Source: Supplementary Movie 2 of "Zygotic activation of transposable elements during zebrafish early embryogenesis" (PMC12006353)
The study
The authors use long-read RNA sequencing to catalogue transcripts in early zebrafish embryos, including previously unannotated genes. They knock out two of these genes with CRISPR-Cas9; one is zeat1, whose transcript is supplied by the mother.

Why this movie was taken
To follow cell cycles in a living Mzeat1 embryo (homozygous mutant mother, wild-type father); a companion movie shows wild type. Embryos were injected at the one-cell stage with H1m-GFP protein (green, linker histone, labels chromatin) and WGA-Alexa 647 (red, used to label the nuclear envelope). Single panel, confocal (Leica SP8), embryo mounted in methylcellulose at 26 °C. The legend gives the span as the 64-cell to 512-cell stages. Scale bar 15 µm. The printed clock runs from 0:00:00.000 to 0:01:48.000; read as 1 min 48 s this seems too short for several cell cycles, so its units are unsure. Frame interval and projection depth for the movie are not stated.

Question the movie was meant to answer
How do chromatin and the nuclear envelope look and change through successive cell cycles in embryos lacking maternal zeat1?

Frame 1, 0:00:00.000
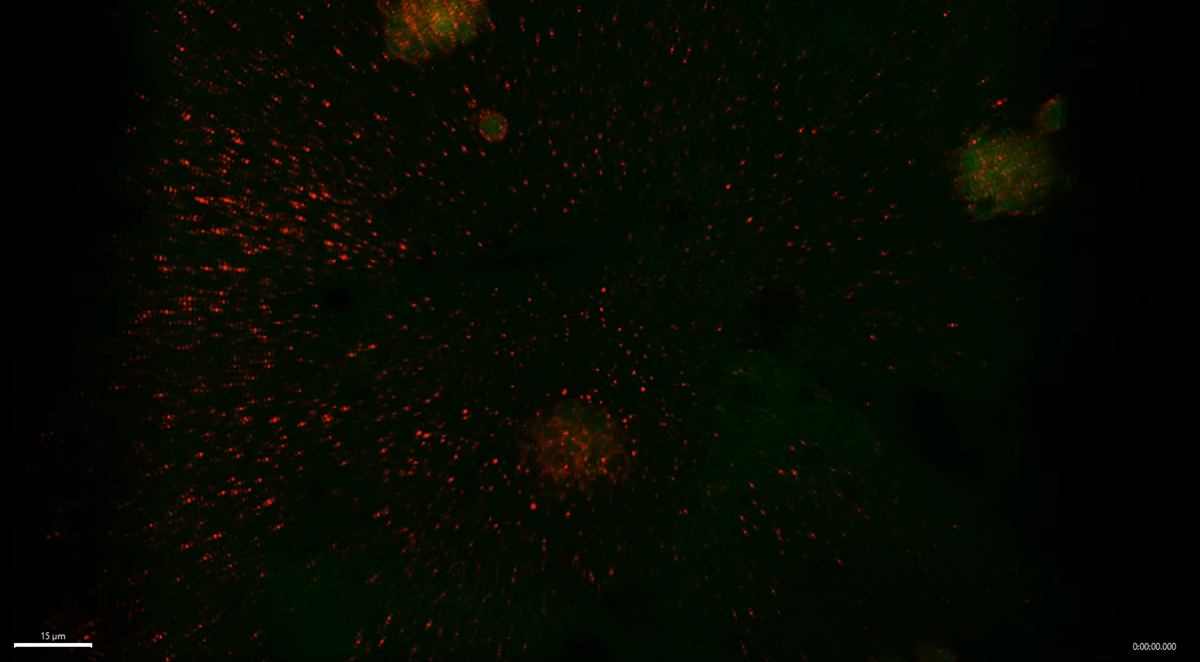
These are blastomeres of a zebrafish embryo at about the 64-cell stage, dividing on proteins and RNAs loaded into the egg. In normal embryos the cycles are fast and nearly synchronous, about 15 minutes each, alternating DNA replication with mitosis and almost no gap phases. Each mitosis dismantles the nuclear envelope; afterwards chromosomes gain membrane individually, as karyomeres, which fuse into one nucleus. The sperm's wild-type zeat1 copy probably cannot help before the zygotic genome activates, so the movie tests whether this cycle runs faithfully without the maternal transcript.

The three main nuclei appear to be in interphase: they are rounded, roughly 20 µm across, with H1m-GFP spread through them and no condensed chromosomes. WGA, which binds sugar-modified nucleoporins, marks them as speckles rather than clean rims. The central nucleus has little H1m signal, meaning either less chromatin or a deeper or grazing view.

Two bodies about 6 µm wide lie near the upper nuclei, each with H1m inside a WGA rim. They resemble micronuclei, perhaps from chromosomes left behind in an earlier division, though unfused karyomeres are possible. Many cytoplasmic WGA puncta may be glycoprotein vesicles, nucleoporin stores or probe aggregates. One frame cannot tie any of this to zeat1 loss.

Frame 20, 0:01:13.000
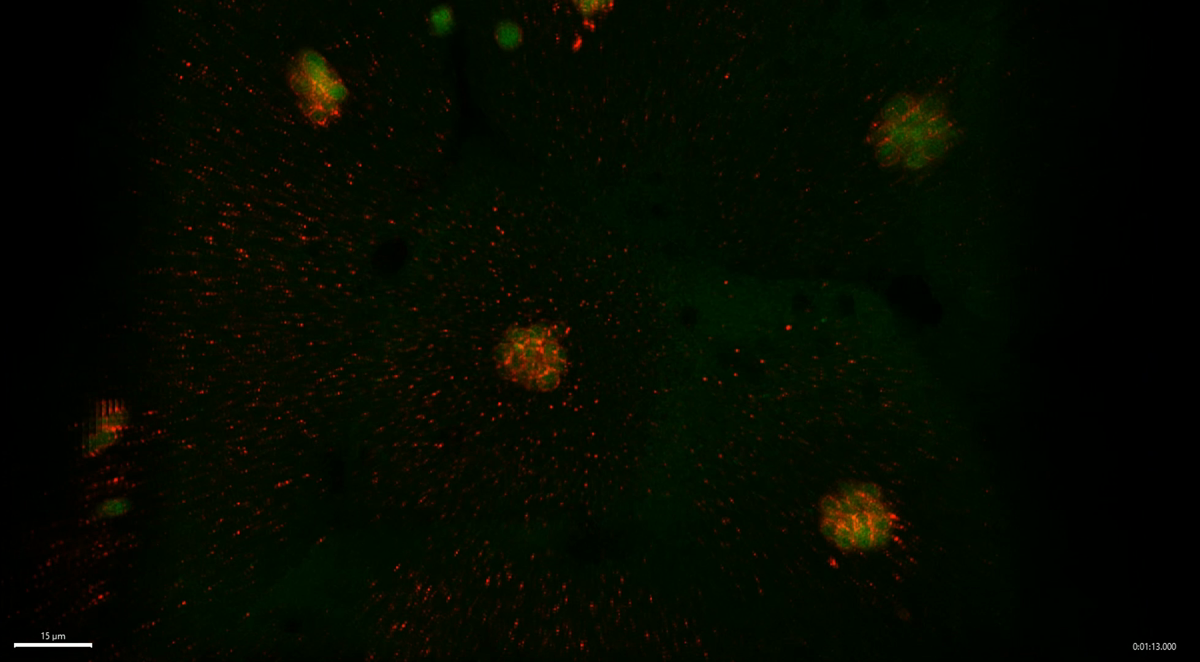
The blastomeres passed through one mitosis and have rebuilt their nuclei, but some chromatin was left out. Both small bodies from the first frame condensed along with the nuclei and lost their WGA rims, yet neither joined the metaphase plate beside it. They therefore behave as micronuclei that respond to Cdk1 without being captured by the spindle; in human cells, chromatids from micronuclei often fail to build a proper kinetochore (PMC6051344).

In both upper divisions, a further H1m clump stayed between the separating sets. WGA returned to individual chromosomes during separation; the nuclei are now lobed, with internal WGA partitions that fit karyomeres packed side by side. Two H1m-rich bodies with only a faint WGA edge lie between the upper daughters, probably micronuclei made of the stray chromatin. The central nucleus carried abundant chromosomes, so its earlier faint H1m was probably a matter of focal plane. In the companion wild-type movie, sets part almost cleanly.

Cytoplasmic WGA puncta vanished in mitosis and returned afterwards, favouring nucleoporin stores such as annulate lamellae over inert aggregates. Plate to nucleus took three clock units; metaphase to interphase takes about 8 minutes in other zebrafish embryos at this age (PMC4351100), so one unit is probably two to three minutes. The printed jump from 0:00 to 1:09 spans only a small step in the cell cycle.

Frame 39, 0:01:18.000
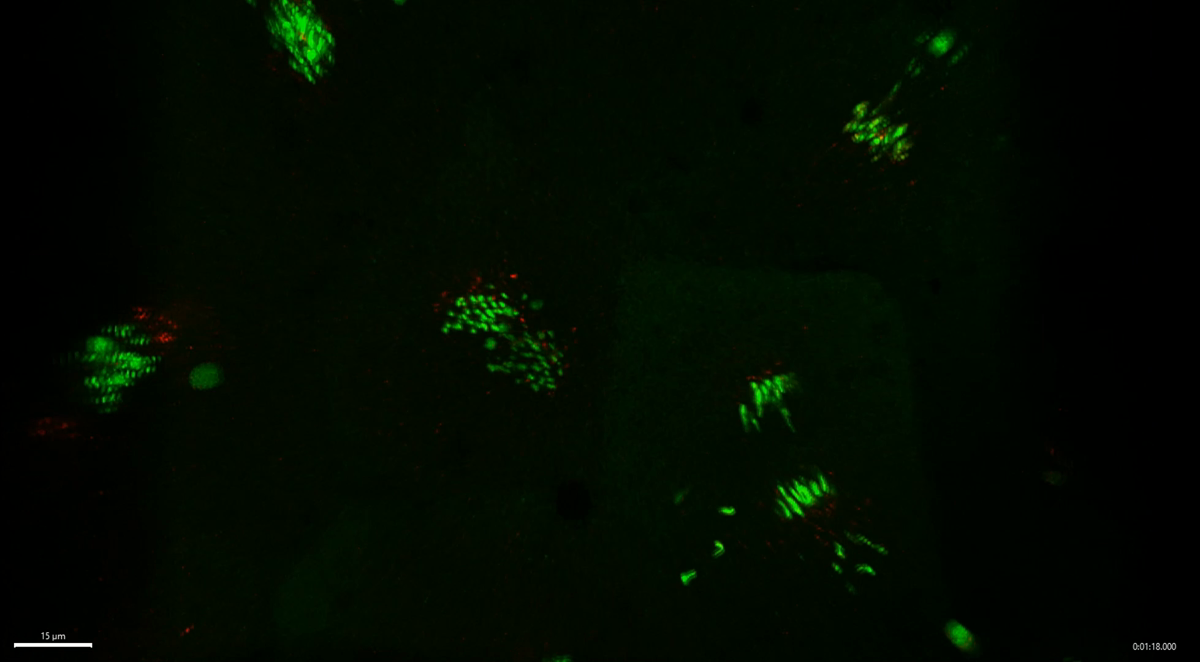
The blastomeres ran straight from S phase into another mitosis, and at least one spindle is segregating without having captured every chromosome. The nuclei first swelled, but WGA partitions persisted inside them, and in the central nucleus WGA rims still enclosed separate compartments as H1m condensed. Karyomere fusion was therefore incomplete when mitosis began; in the companion wild-type movie, nuclei enter mitosis as smooth single ovals with a few internal WGA lines. The two right-hand nuclei and the central one condensed first, while the left-hand ones stayed in interphase. Cytoplasmic WGA puncta thinned around the early nuclei before disappearing everywhere, as expected if Cdk1 activity rises locally.

In the lower-right cell, several chromosomes already lay off the metaphase plate, some near one pole; the main sets separated anyway, leaving them scattered. This is failed congression rather than simple lagging. Zebrafish embryos before the mid-blastula transition lack a working spindle checkpoint (PMC4351100), so anaphase would not wait. In the upper-right cell, H1m strands link a chromosome set to a compact body lying about where the sister set should be, perhaps trailing chromosomes. A rounded H1m body beside the far-left spindle is probably a micronucleus.

Plate to plate took seven to eight clock units, which at two to three minutes each is close to a normal cycle.

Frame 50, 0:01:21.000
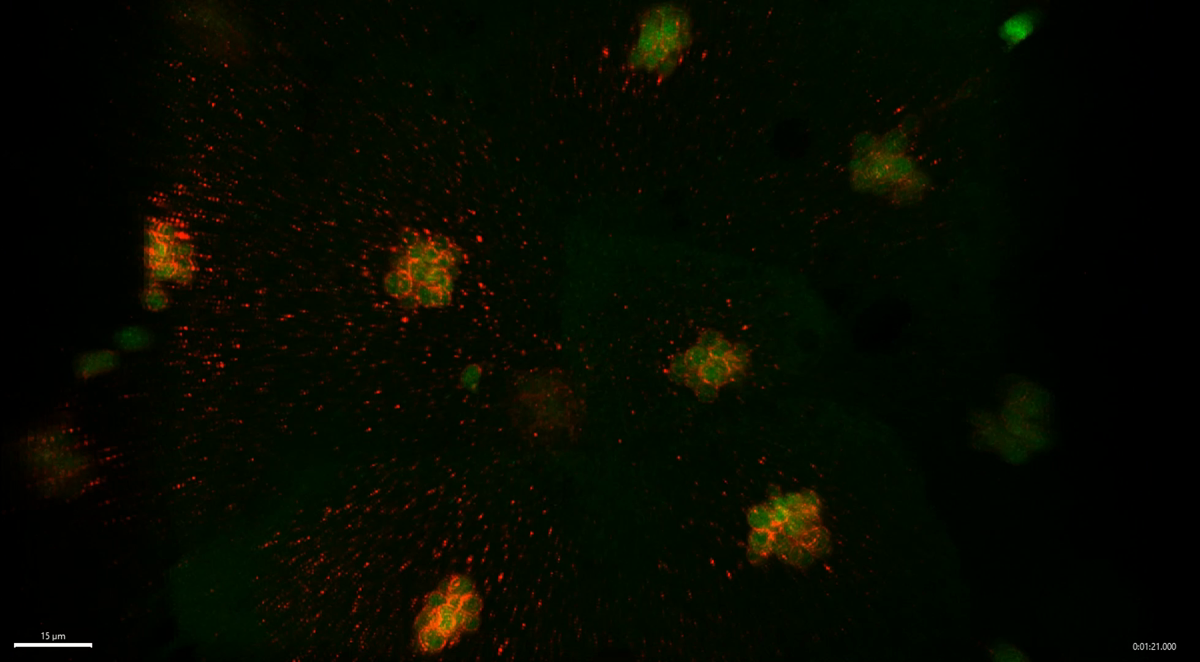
The blastomeres leave mitosis and rebuild nuclei chromosome by chromosome, and where a chromosome lies seems to decide how soon it gets an envelope. WGA rims first enclosed single chromosomes, which swelled as H1m dimmed; these karyomeres then packed into lobed nuclei with WGA partitions still inside. The leftmost and top sets stayed condensed longer, so the cells remain slightly out of step.

In the lower-right cell, chromosomes near the pole acquired rims and were apparently gathered into the daughter nucleus, so failed congression need not mean loss. Two small WGA-rimmed bodies stayed apart for a while, probably micronuclei, but are no longer in view.

Chromatin left between the central daughters and between the far-left daughters first formed compact, WGA-poor bodies. The outer far-left body has since swollen, its H1m has dimmed by about half and WGA has appeared on it, so there the envelope was late rather than absent. In other cells, midzone Aurora B and spindle microtubules are each proposed to hinder pore assembly on lagging chromosomes (PMC7289584); something similar may operate here.

Returning cytoplasmic WGA puncta form radial tracks around the nuclei, suggesting alignment along astral microtubules.

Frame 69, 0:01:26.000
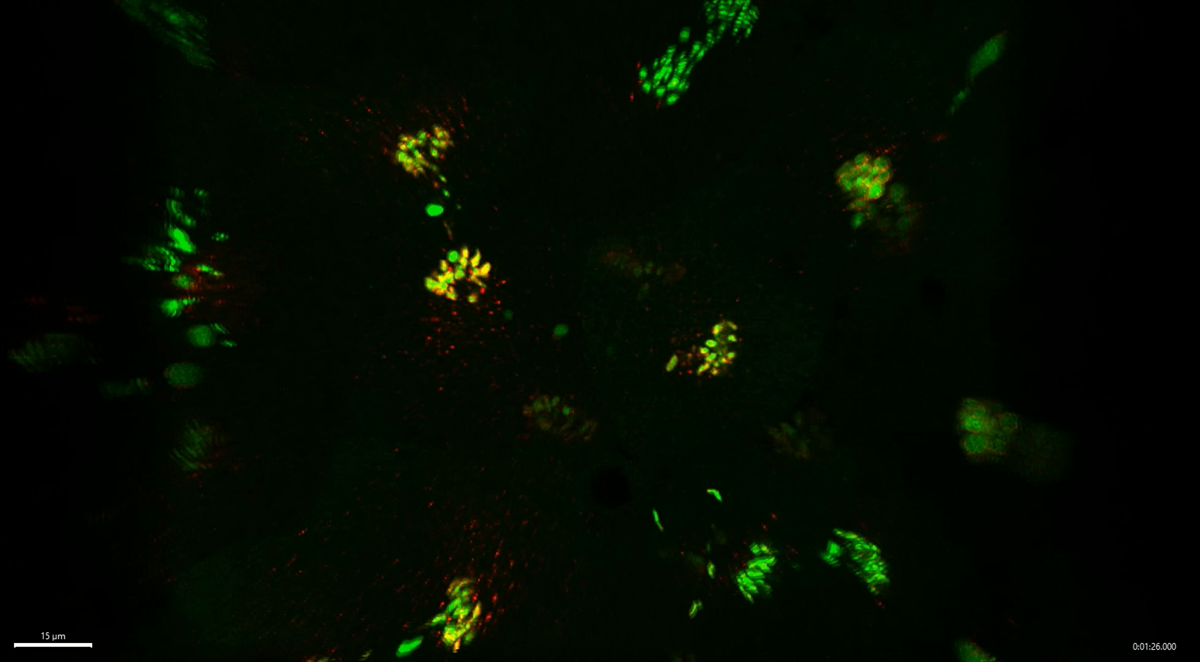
The blastomeres enter a third mitosis, again about seven clock units after the last, so the cycle timer has not visibly slowed and does not wait for stray chromatin. H1m condensed first in the two right-hand nuclei and last at the far left; now the right-hand daughters are packing karyomeres while far-left chromosomes remain condensed. This fits Cdk1 activity crossing the embryo as a wave. The central nucleus still had internal WGA partitions shortly before condensing, so its karyomeres probably had not fully fused.

The lower-right spindle again separated its main sets with several condensed chromosomes scattered beyond one pole. These and the main sets still lack WGA, so their envelope fate is undecided. In the left-central cell, WGA already coats both sets, but a rounded H1m body between them stays WGA-poor, supporting position-dependent envelope assembly. Near the faint central daughters, a similar body may be the previous cycle's micronucleus, carried through mitosis without rejoining a nucleus, though focus shifts make its identity uncertain.

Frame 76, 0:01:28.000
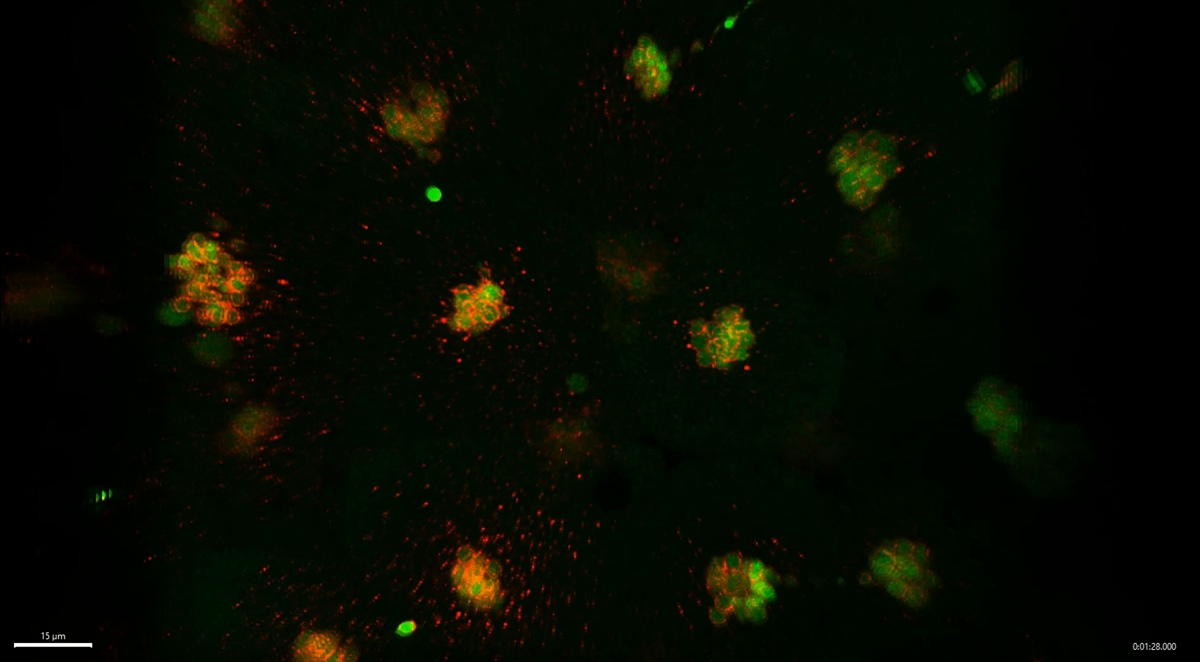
The daughter nuclei are rebuilding, and the lower-right cell has recovered the chromosomes its spindle failed to gather. Each scattered chromosome beyond the pole gained its own WGA rim and swelled into a karyomere beside the main set, then joined one lobed cluster, so failed congression did not cause obvious loss here.

The far-left cell seems not to have segregated at all. Its chromosomes stayed scattered without a clear plate, gained WGA while still separate and elongated, then packed into a single cluster; no matching sister set appeared. This cluster is about 19 µm across, against 12–16 µm for its neighbours, and holds roughly 1.7 times their H1m, whereas it matched them before mitosis. Failed segregation would explain this, though a sister at another depth is possible. Two smooth round H1m bodies beside it, probably earlier micronuclei, never resolved into chromosomes.

Chromatin between daughters fared less well. In the left-central cell, a small piece close to the upper daughter gained WGA and was apparently absorbed, while the rounded H1m body further out stayed compact and WGA-poor. A beaded H1m string linked the top daughters, and one bead persists. However, fragments strung between the lower-right daughters did acquire WGA, so distance from the set, compaction or timing may matter as well as position.

Denser WGA puncta radiating from the nuclei suggest returning nucleoporin stores along interphase asters.

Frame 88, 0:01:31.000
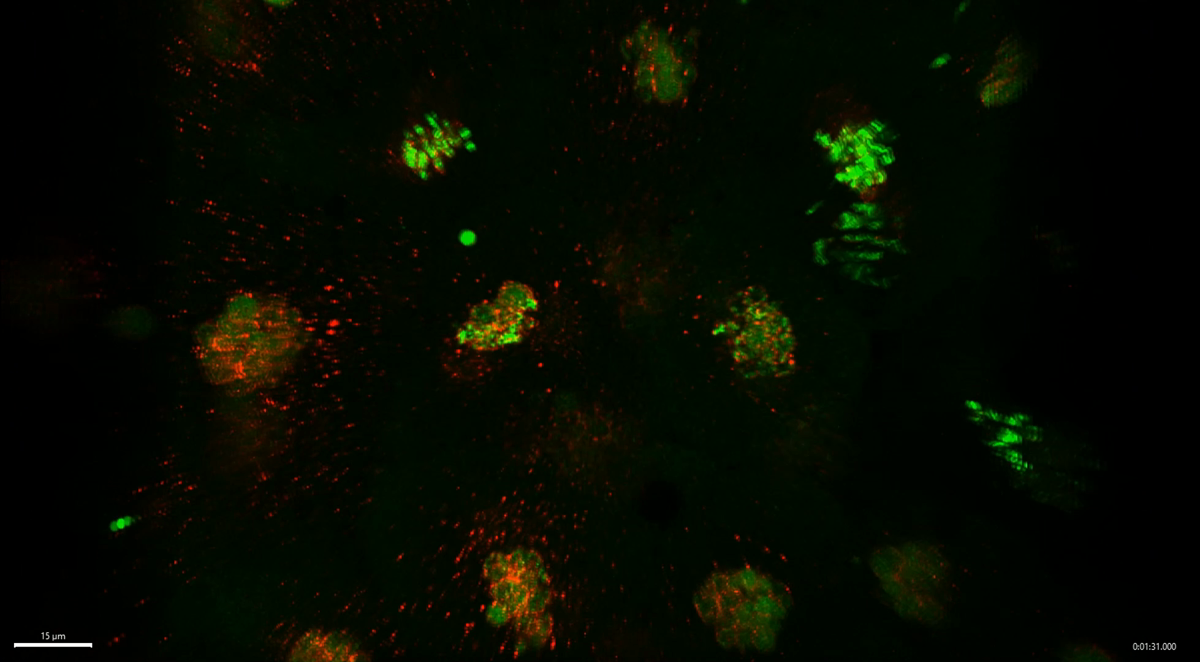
The earliest blastomeres enter a fourth mitosis, while their neighbours are still rebuilding interphase nuclei. The karyomere clusters first rounded and swelled, as expected of nuclear import and DNA replication; the far-left one remains the largest, at about 19 µm. Then, within about one clock unit, H1m condensed into discrete chromosomes in the upper-right, right-edge and upper-left cells. The first two have lost their WGA rims, while the upper-left one still has WGA between its chromosomes.

The two central nuclei show the same order of events: H1m condenses, mostly near compartment edges, while WGA rims and partitions remain. Condensation therefore precedes full envelope dismantling, and these karyomeres had evidently not all fused by then.

The lower-right nuclei remain in interphase although the upper-left one has condensed, so a simple right-to-left Cdk1 wave is not enough. Upper-left had packed its karyomeres earlier, so each cell may largely keep its own offset.

The round H1m body between the upper-left and central cells stayed compact and WGA-poor throughout. Near the bottom nucleus, two small bodies dimmed and disappeared, either absorbed or out of focus.

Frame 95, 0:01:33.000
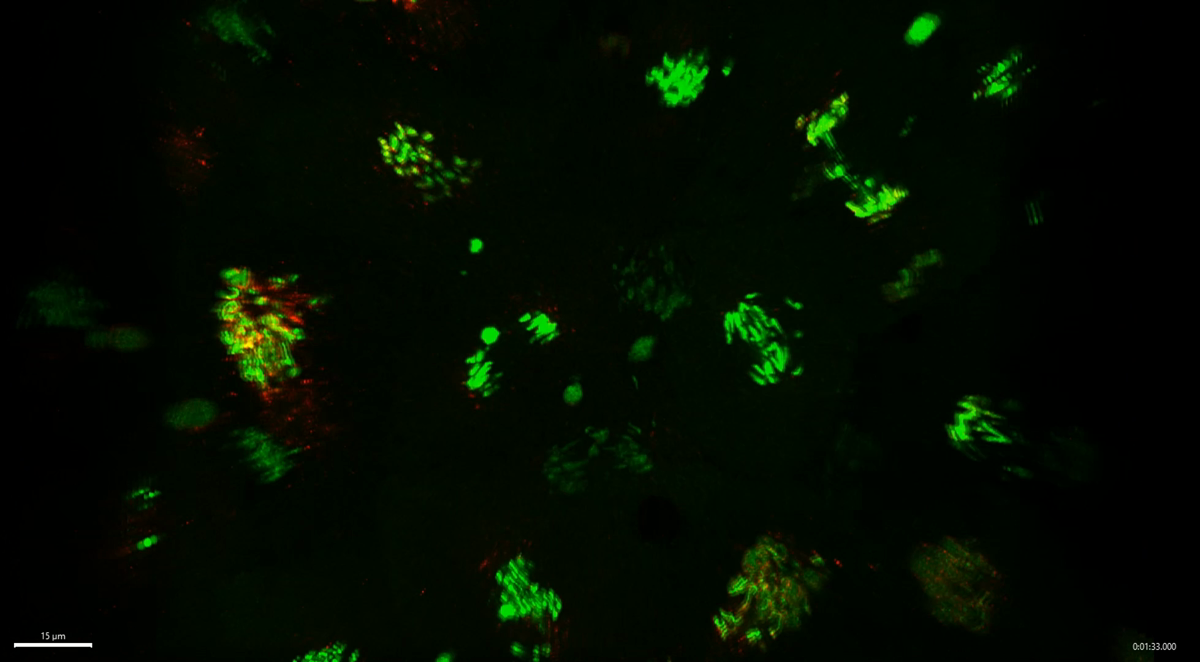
The upper-right cell passed from prometaphase through metaphase into anaphase, and its chromosomes did not all part cleanly. A few lay off its plate; the sets then separated with thin H1m strands and clumps stretched between them. These bridges suggest sister chromatids still physically joined, perhaps by incompletely replicated or tangled DNA, a different fault from failed congression, although lagging chromosomes could look similar. WGA is already returning along the sets, mainly poleward, while the bridge stays WGA-poor, so position probably matters despite the exceptions.

In the left-central cell, a round H1m body sat at one end of the plate and now lies beside one daughter set, suggesting that it is not segregating like a normal chromosome. The older WGA-poor body nearby persists, even with mitosis all around it.

The far-left nucleus condensed only now, with WGA still among its chromosomes; cytoplasmic puncta lingered longest there, consistent with local Cdk1 timing. A lower-right nucleus is only starting to condense and its neighbour remains in interphase, so asynchrony is now about a whole mitosis.

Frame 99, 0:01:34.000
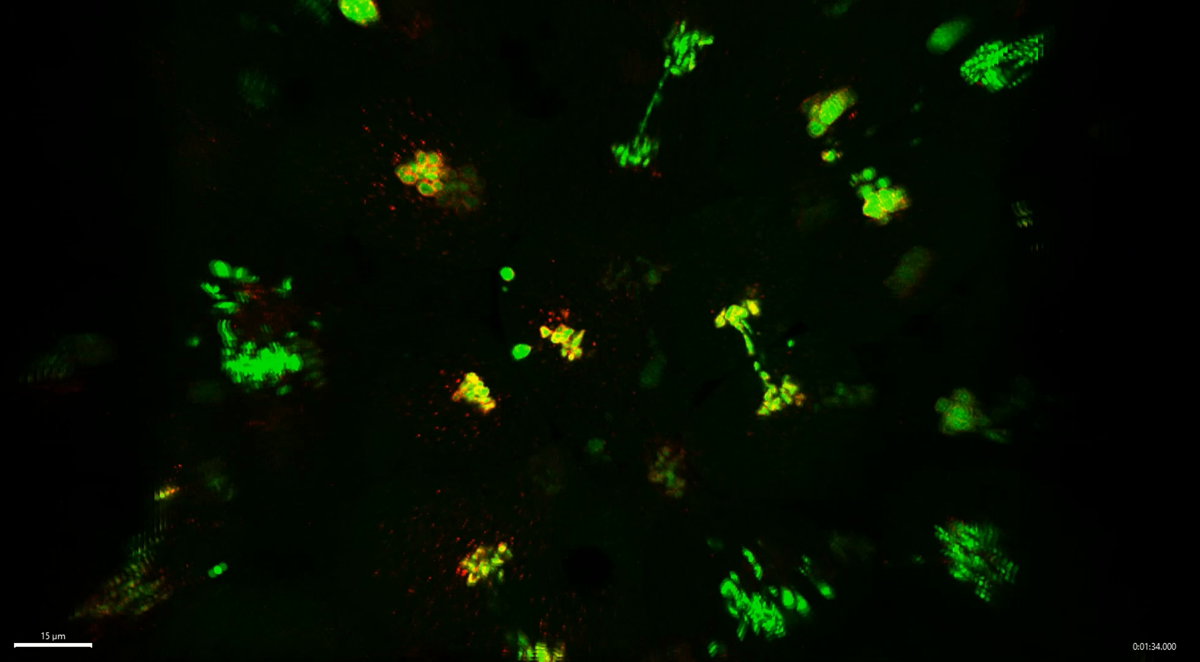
The blastomeres' sister chromosome sets are often failing to part cleanly: two more cells now stretch chromatin between their daughters, a continuous H1m thread in the upper-middle cell and a beaded strand in the central-right one. Recurrence across three cells makes a shared cause likely, perhaps incomplete replication or decatenation in such short cycles, though wild type must show whether this is excessive.

In the upper-right cell the bridge is no longer visible, leaving a small WGA-positive body between daughters that have become karyomere clusters. So the bridge's WGA-poor state was at least partly temporary, contrary to my emphasis on position. The left-central round body still lacks WGA; it stayed behind as its neighbouring daughter set moved away, so it was not being carried with that set.

The far-left cell has formed a plate, but many chromosomes lie off one side around faint residual WGA, probably near a pole. The lower-right cell also has scattered chromosomes, so congression trouble recurs in more than one cell. WGA puncta are already returning around the left-central and bottom daughters.

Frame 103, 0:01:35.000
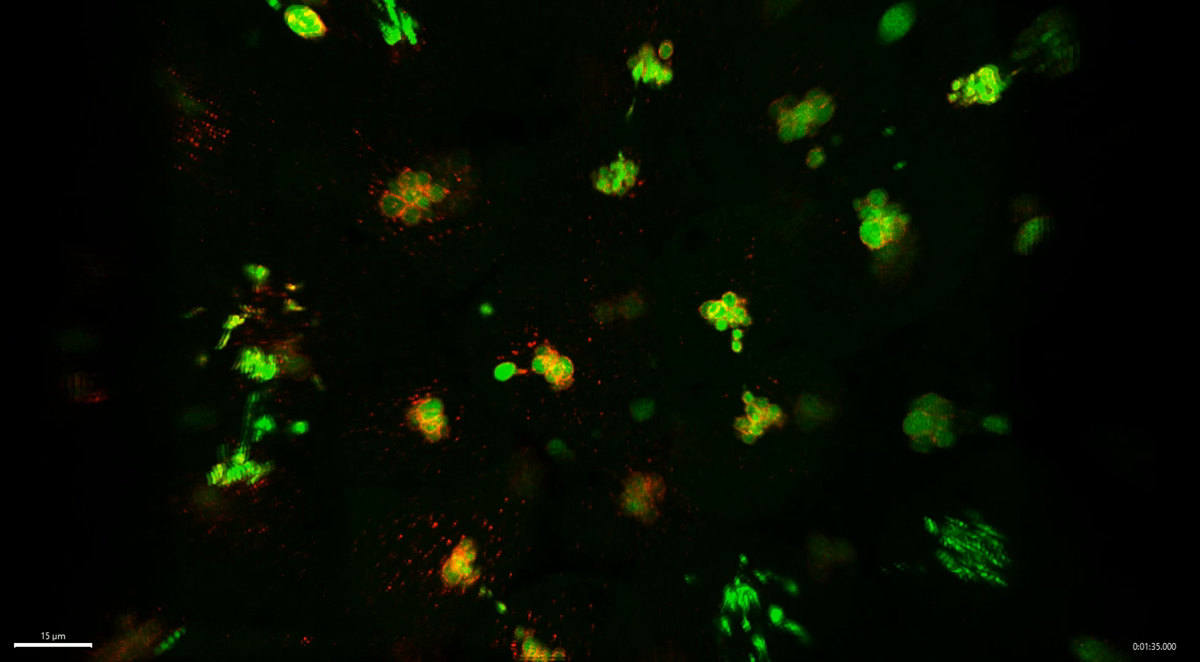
The blastomeres are clearing most of their chromatin bridges as they leave mitosis. The upper-middle thread has shrunk to a short H1m tail on one daughter. The central-right strand is replaced by two small WGA-rimmed bodies beside the upper daughter, probably bridge chromatin that became karyomeres. The links were therefore probably resolved late or broken; H1m cannot distinguish these.

The far-left cell entered anaphase without gathering its stray chromosomes. Those beyond the upper set already carry WGA, while clumps trailing between the sets remain WGA-poor. This supports earlier envelope assembly away from the midzone, though perhaps only as a delay.

The left-central round body still lacks a full rim, but a WGA-positive streak now joins it to the upper daughter, not to the lower set it lay beside in anaphase. This may be a membrane link, so a body left behind by one sister may be taken up by the other.

Elsewhere, karyomeres swell as H1m dims, fitting decondensation and nuclear import. The lower-right cells still hold condensed, WGA-free chromosomes, so they remain out of step.

